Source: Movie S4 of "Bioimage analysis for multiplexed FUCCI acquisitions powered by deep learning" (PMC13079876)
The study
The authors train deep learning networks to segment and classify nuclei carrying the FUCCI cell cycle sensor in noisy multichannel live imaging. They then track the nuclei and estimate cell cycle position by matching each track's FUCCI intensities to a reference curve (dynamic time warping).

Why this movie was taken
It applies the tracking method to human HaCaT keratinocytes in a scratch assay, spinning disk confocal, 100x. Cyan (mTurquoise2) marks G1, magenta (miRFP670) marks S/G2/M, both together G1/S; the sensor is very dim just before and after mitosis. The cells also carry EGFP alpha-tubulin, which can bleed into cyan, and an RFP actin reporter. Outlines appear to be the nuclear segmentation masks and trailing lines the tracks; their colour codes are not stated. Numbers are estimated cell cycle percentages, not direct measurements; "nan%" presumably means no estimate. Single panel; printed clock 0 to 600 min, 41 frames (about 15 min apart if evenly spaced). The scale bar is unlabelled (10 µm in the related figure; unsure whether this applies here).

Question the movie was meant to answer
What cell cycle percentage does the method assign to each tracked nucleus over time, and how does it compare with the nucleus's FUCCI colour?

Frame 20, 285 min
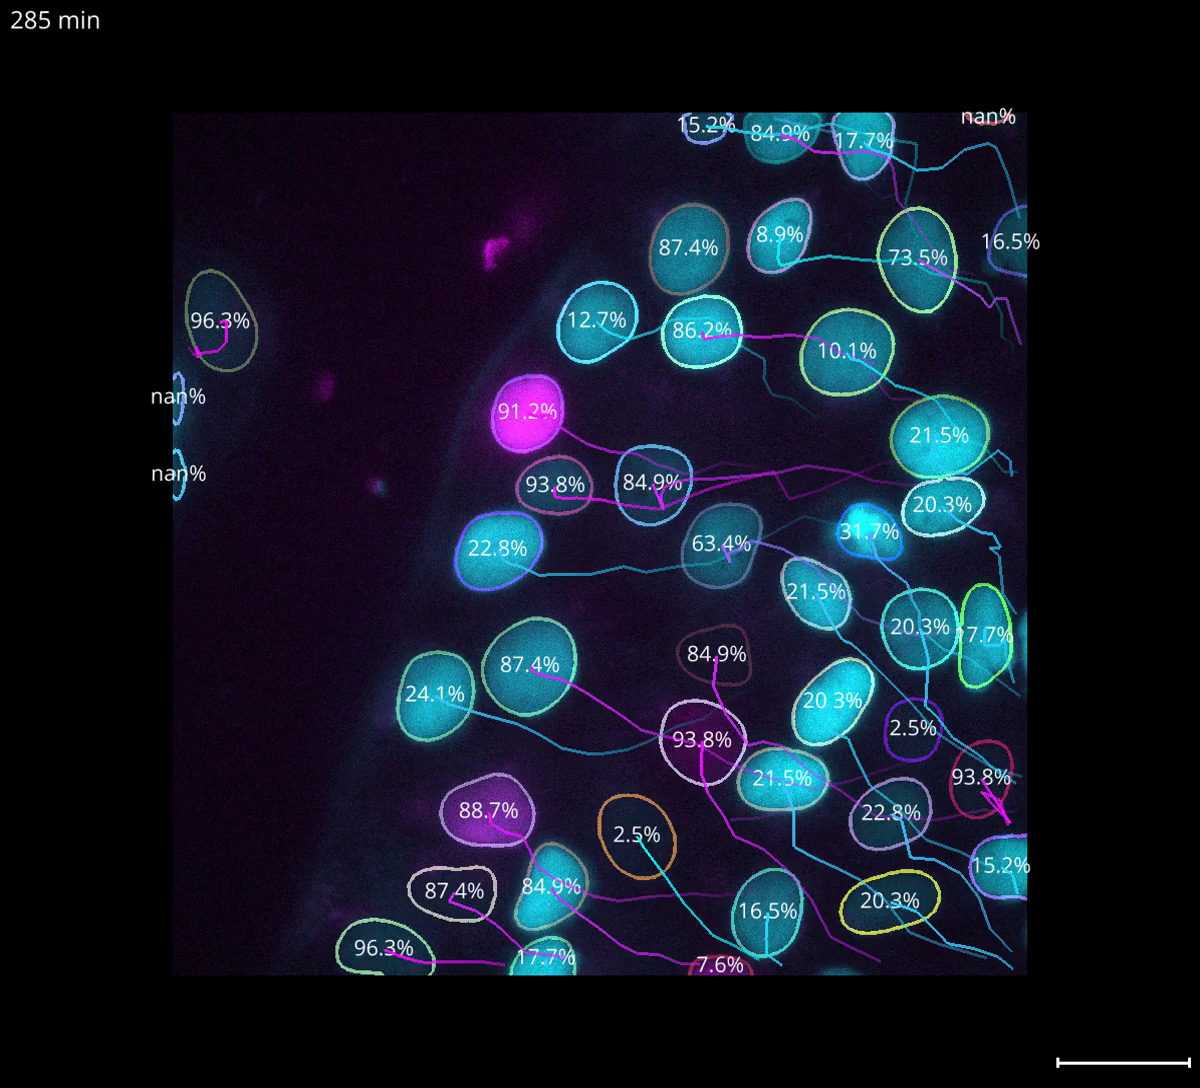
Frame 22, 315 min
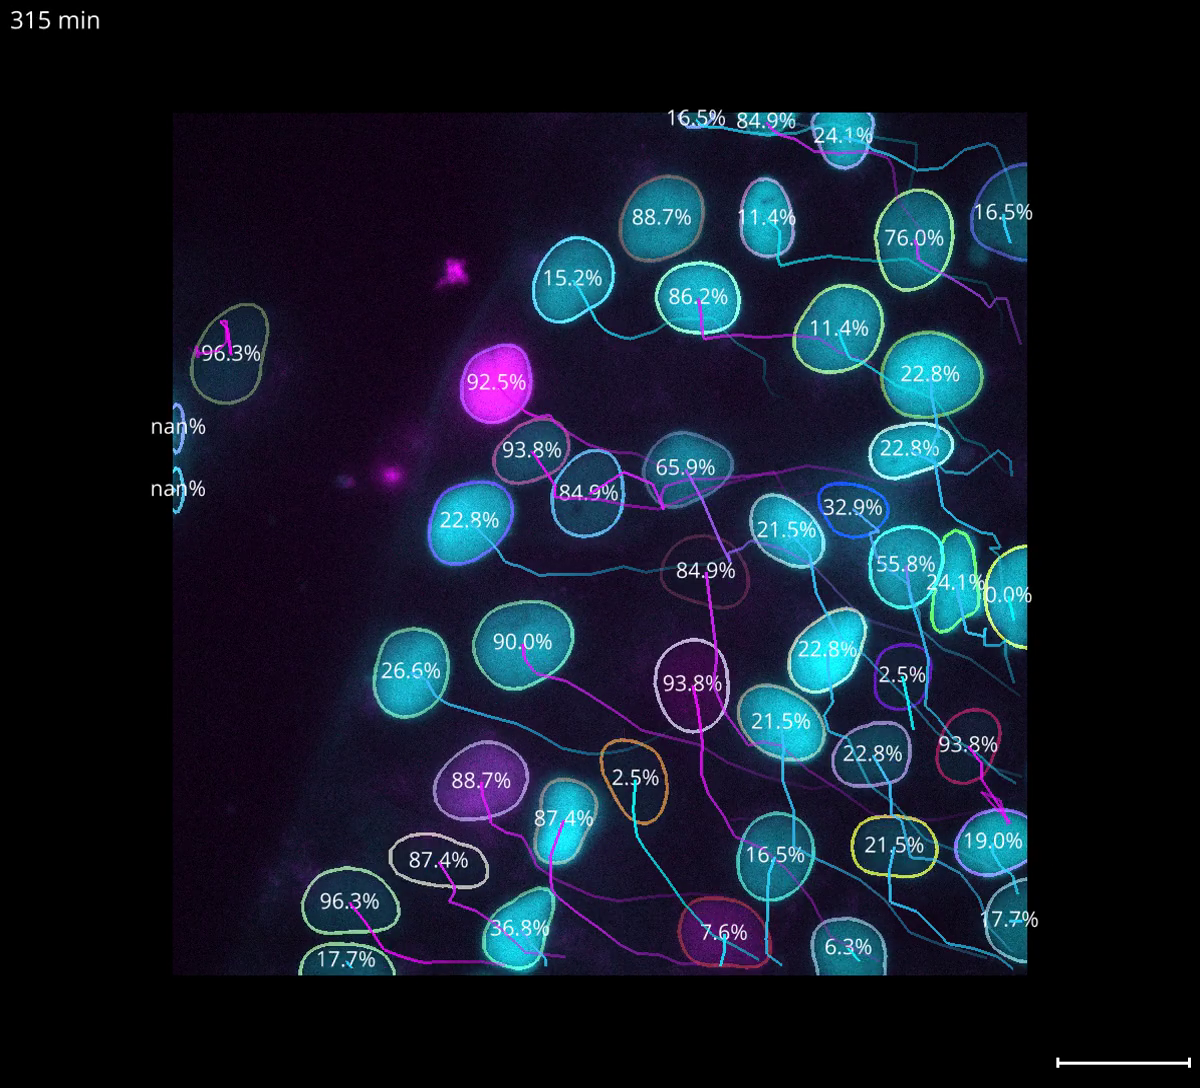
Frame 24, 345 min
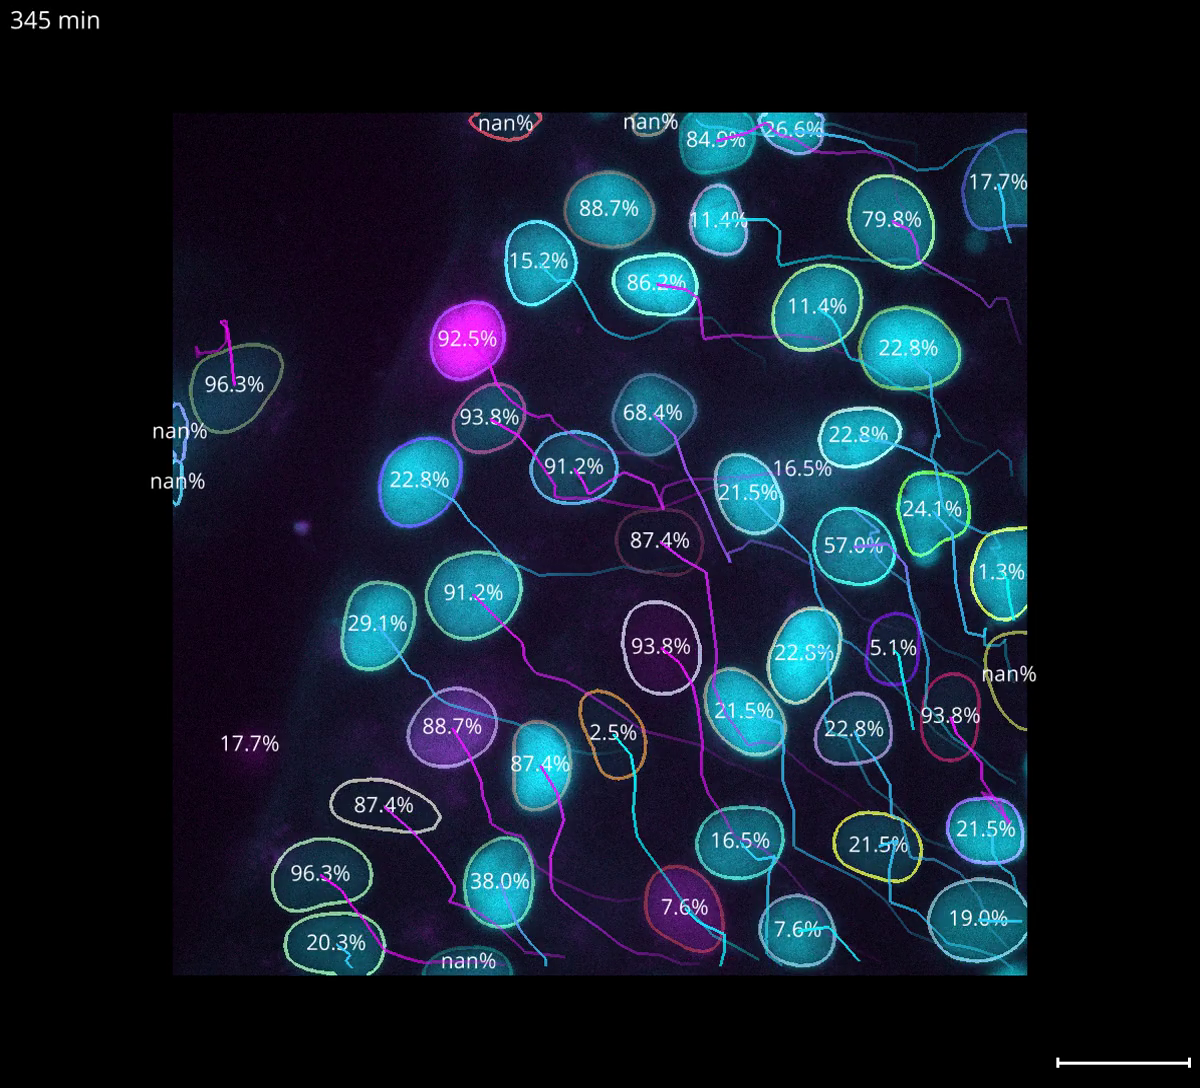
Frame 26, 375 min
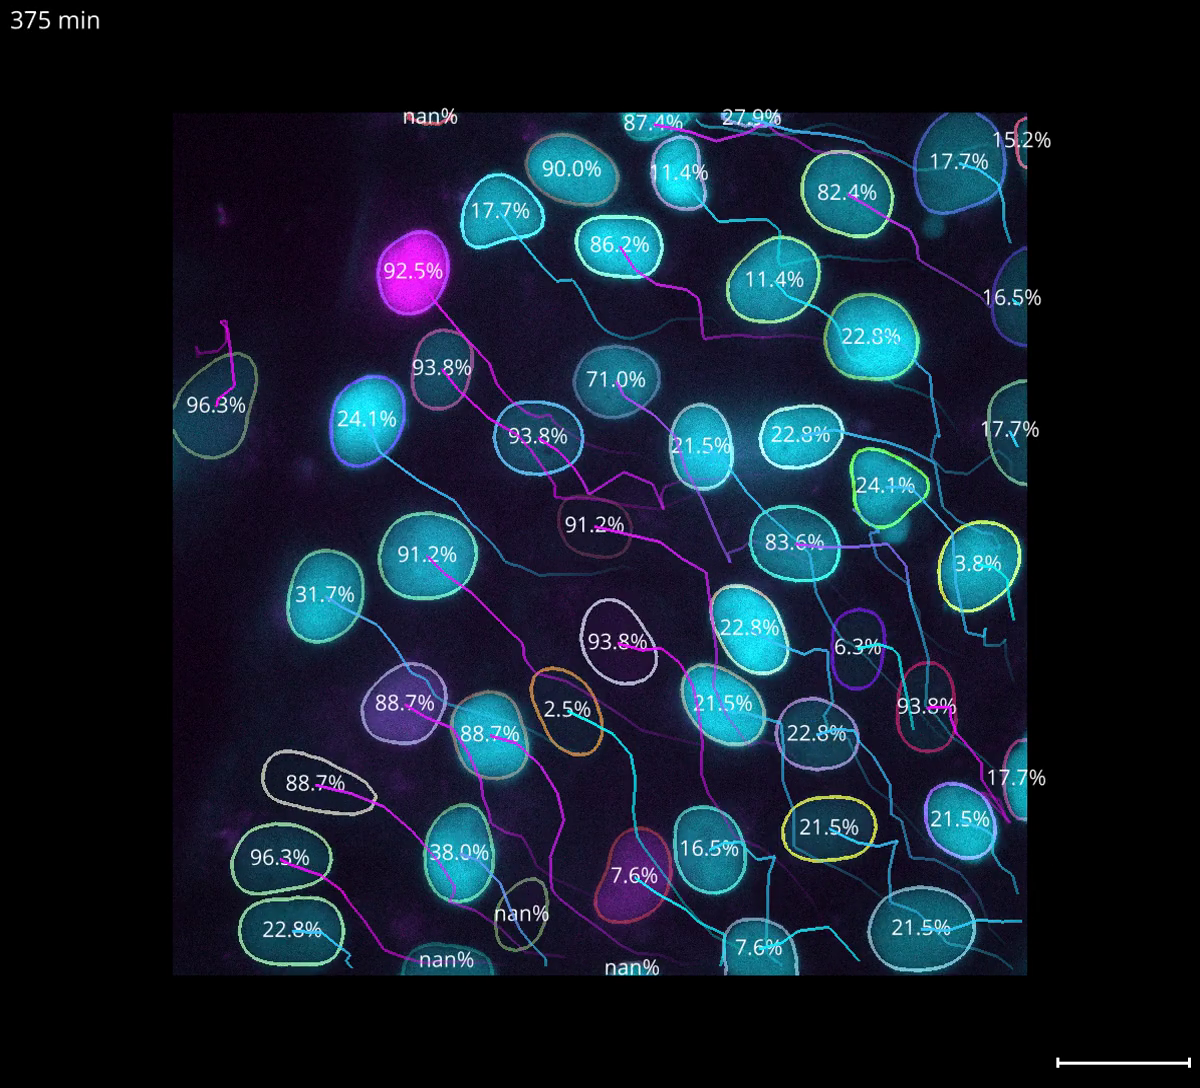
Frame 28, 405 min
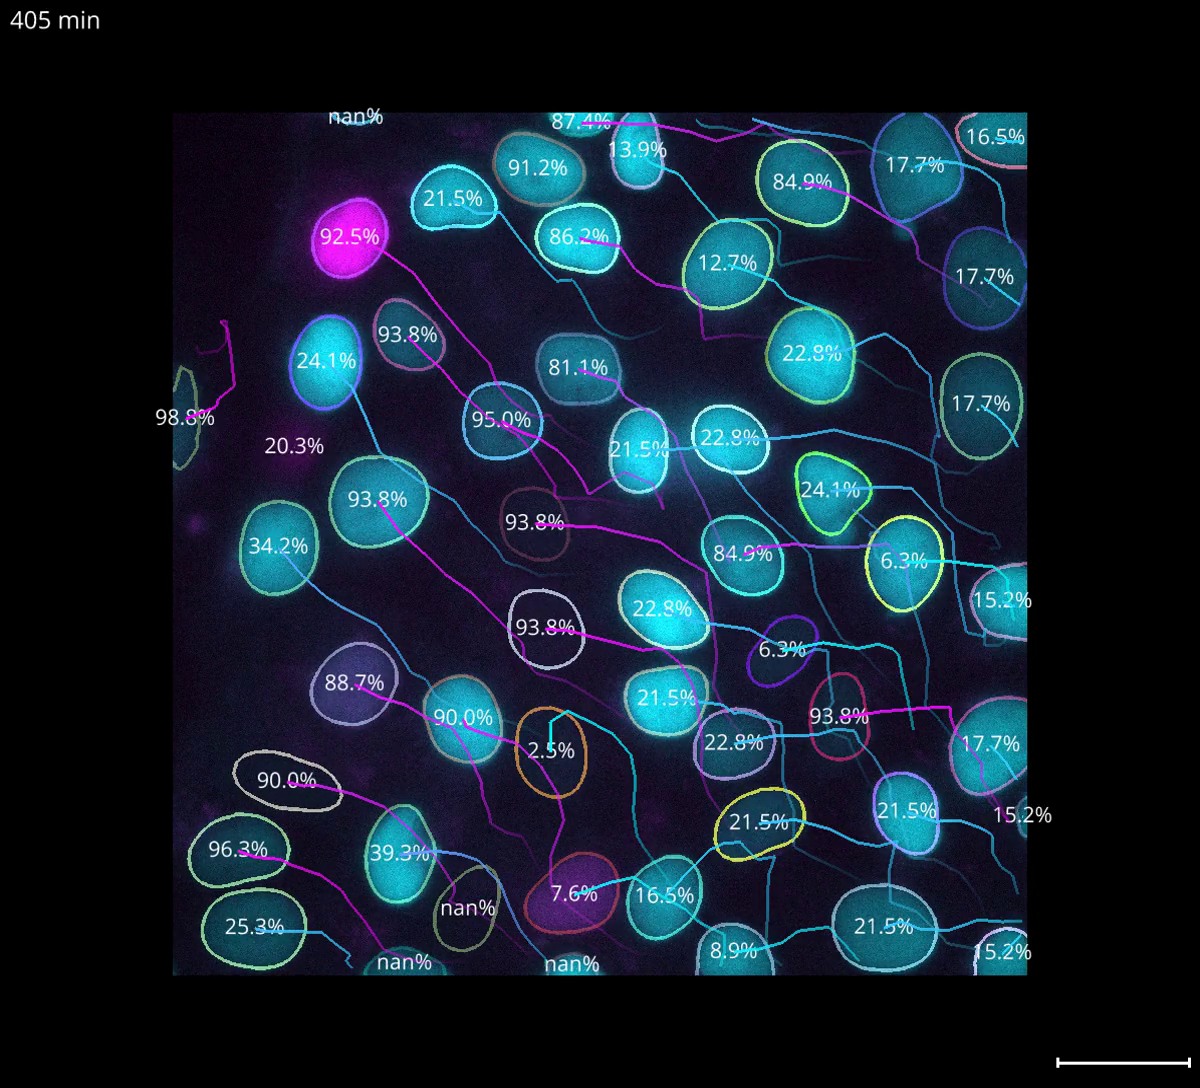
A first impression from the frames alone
One undivided nucleus loses miRFP670 almost switch-like and changes shape. The nucleus is weakly but clearly miRFP670-positive at 315-345 min, fainter at 360 min and nearly dark by 375 min. In the same frames its outline turns from smooth oval to angular. Its area falls only slightly, no second nucleus appears, and it stays single to 600 min. That is faster than the slow decline in the neighbouring 88.7% nucleus and closer to the pace of APC/C destruction. A geminin-type reporter normally disappears at mitotic exit. Loss from an intact nucleus could mean premature APC/C-Cdh1 activation in G2 (a skipped mitosis or G2 exit), which is inference. A tilt out of focus or a track swap could also do it.

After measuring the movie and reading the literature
Three skin cell nuclei lose division colour undivided
In a healing sheet of human skin cells, three nuclei carrying the colour of cells preparing to divide slowly lost it and gained some of the resting-stage colour without visibly splitting; why this happened, and whether they had copied their DNA, is not known.

What cannot be tested comes first. The movie is an 8-bit rendering of one plane, without DNA content, a histone marker or an APC/C test. Whether these nuclei were in G2, are tetraploid, or activated Cdh1 early is unknown. The one indirect check, T1's final area against the sheet median, gave no sign of a large nucleus.

What is seen: 3 tracked HaCaT nuclei in one field lost the S/G2/M colour without a visible division. The '93.8%' nucleus (T1) lost magenta between about 308 and 440 min (90 to 10%), which is gradual, not a switch. The '7.6%' nucleus (T3) was level to 405 min and then fell over about 115 min. The '88.7%' neighbour (T2) took about 260 min. All three stayed single to 600 min.

Division looks different. In HT1080 Movie S3, 4 of 4 magenta losses that I viewed ended in two nuclei, with magenta spreading through the cell beforehand in the clearest cases. That is another cell line. In this movie one magenta cell at the right edge disappears between 240 and 255 min and two dim nuclei follow, a probable division. The paper's tubulin image at 390 min shows an intact oval nucleus at T1's position.

T1 does shrink and elongate, by about 28%, and then recovers. Half its magenta had gone before, and none returned, so tilt is unlikely. Bleaching is unlikely because T3 was stable before falling; the near-saturated leader is a weak control.

Cyan rose in all three, which suggests a return toward G1. This is weaker than it looks: one never-magenta dark nucleus stayed flat, but another gained cyan too, and tubulin bleed cannot be separated. T1's weak magenta allows S phase, and T2's slow loss allows simple reporter run-down.

I put 0.6 on a true undivided S/G2-to-G1-like transition and 0.35 on Cdh1-driven G2 exit. Of readable fates, 3 of 4 were undivided losses (3 of 5 with a blurred early case), and at least three more magenta nuclei are censored, so this is no rate. Cause, whether light damage, differentiation, crowding or wounding, is untested.

The source paper does not mention the event in what I read. Fig. 4b prints T1 in white, outside its flagged errors. Figs. 1 and 2 were not opened.

The nearest known result is live FUCCI collapse from G2 to tetraploid G1 in damaged RPE1 cells (PMC12316910). What remains new is only the setting: three nuclei in a HaCaT scratch assay with no drug reported, not found in nine searches.

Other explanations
1) Reduced synthesis, dilution or reporter drift, or quiescence from S phase, without early APC/C activity: about 0.2. Fits slow T2, weak T1 and the cyan rise in dark849.
2) Focus or tilt: about 0.08. T1 deforms at f26-30, but half the magenta was gone by f25 and none returned when area recovered; cyan rises in the same nucleus.
3) Missed mitosis, slippage or a lost daughter: about 0.05. No rounding or second nucleus at 15-min steps; tubulin image at 390 min is interphase-like. Tubulin was seen only at the printed times.
4) Bleaching: about 0.03. T3 holds raw red at 75-80 for f21-28, then falls; the leader stays high but is near saturation (median 233-248), so it is a weak control.
5) Track swap: about 0.03. Continuous outline and path.
6) Tubulin-EGFP bleed contributing to the cyan: possible for part of the gain and not separable in this rendering.
Possible causes, all untested: light damage, keratinocyte differentiation, crowding, wounding. HaCaT p53 mutation is recalled, not checked.

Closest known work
Nearest, opened at passages: PMC12316910. Live FUCCI in RPE1: DNA damage in G2 makes cells go directly to a tetraploid G1 state without mitosis, dependent on p53/p21; Cdh1 knockout reduces it. Same: single-cell FUCCI switch with no mitosis. Differs: induced damage, different cell line, ploidy measured. 
PMC3004957, opened at passages: mitosis block and endoreplication in human epidermal keratinocytes. Differs: skin sections, no live reporter. 
Only search openings seen: PMC7370216 (Cdk1/Plk1 loss, polyploid differentiated epithelium), PMC5029634 (cisplatin fates including HaCaT), PMC6703715 (wound-induced endocycle in Drosophila).
Left as new: only that it is seen in 3 HaCaT nuclei of a scratch assay with no drug reported.

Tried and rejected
Flood-filled outlines leaked (a check found nothing; a check entries for T1 after f28 are a neighbouring G1 nucleus). Replaced by discs centred on each printed '%' label and ray-cast outlines. Chains for T3 and ctl25 before they enter the field follow other labels; leader values from f39 are another nucleus. Area failed in T2 and T3. 
Results against the reading: ordinary final area of T1; cyan gain in never-magenta dark849; T1's weak magenta; T2's slow loss; shared 50% time of T1 and T2 (359 min); near-saturated leader as bleaching control; no repeat in S3. 
S3 object areas are split by overlays, so only median intensity was used. The first version of this report counted the leader in the denominator and said ten searches; corrected here to resolved fates and nine searches.

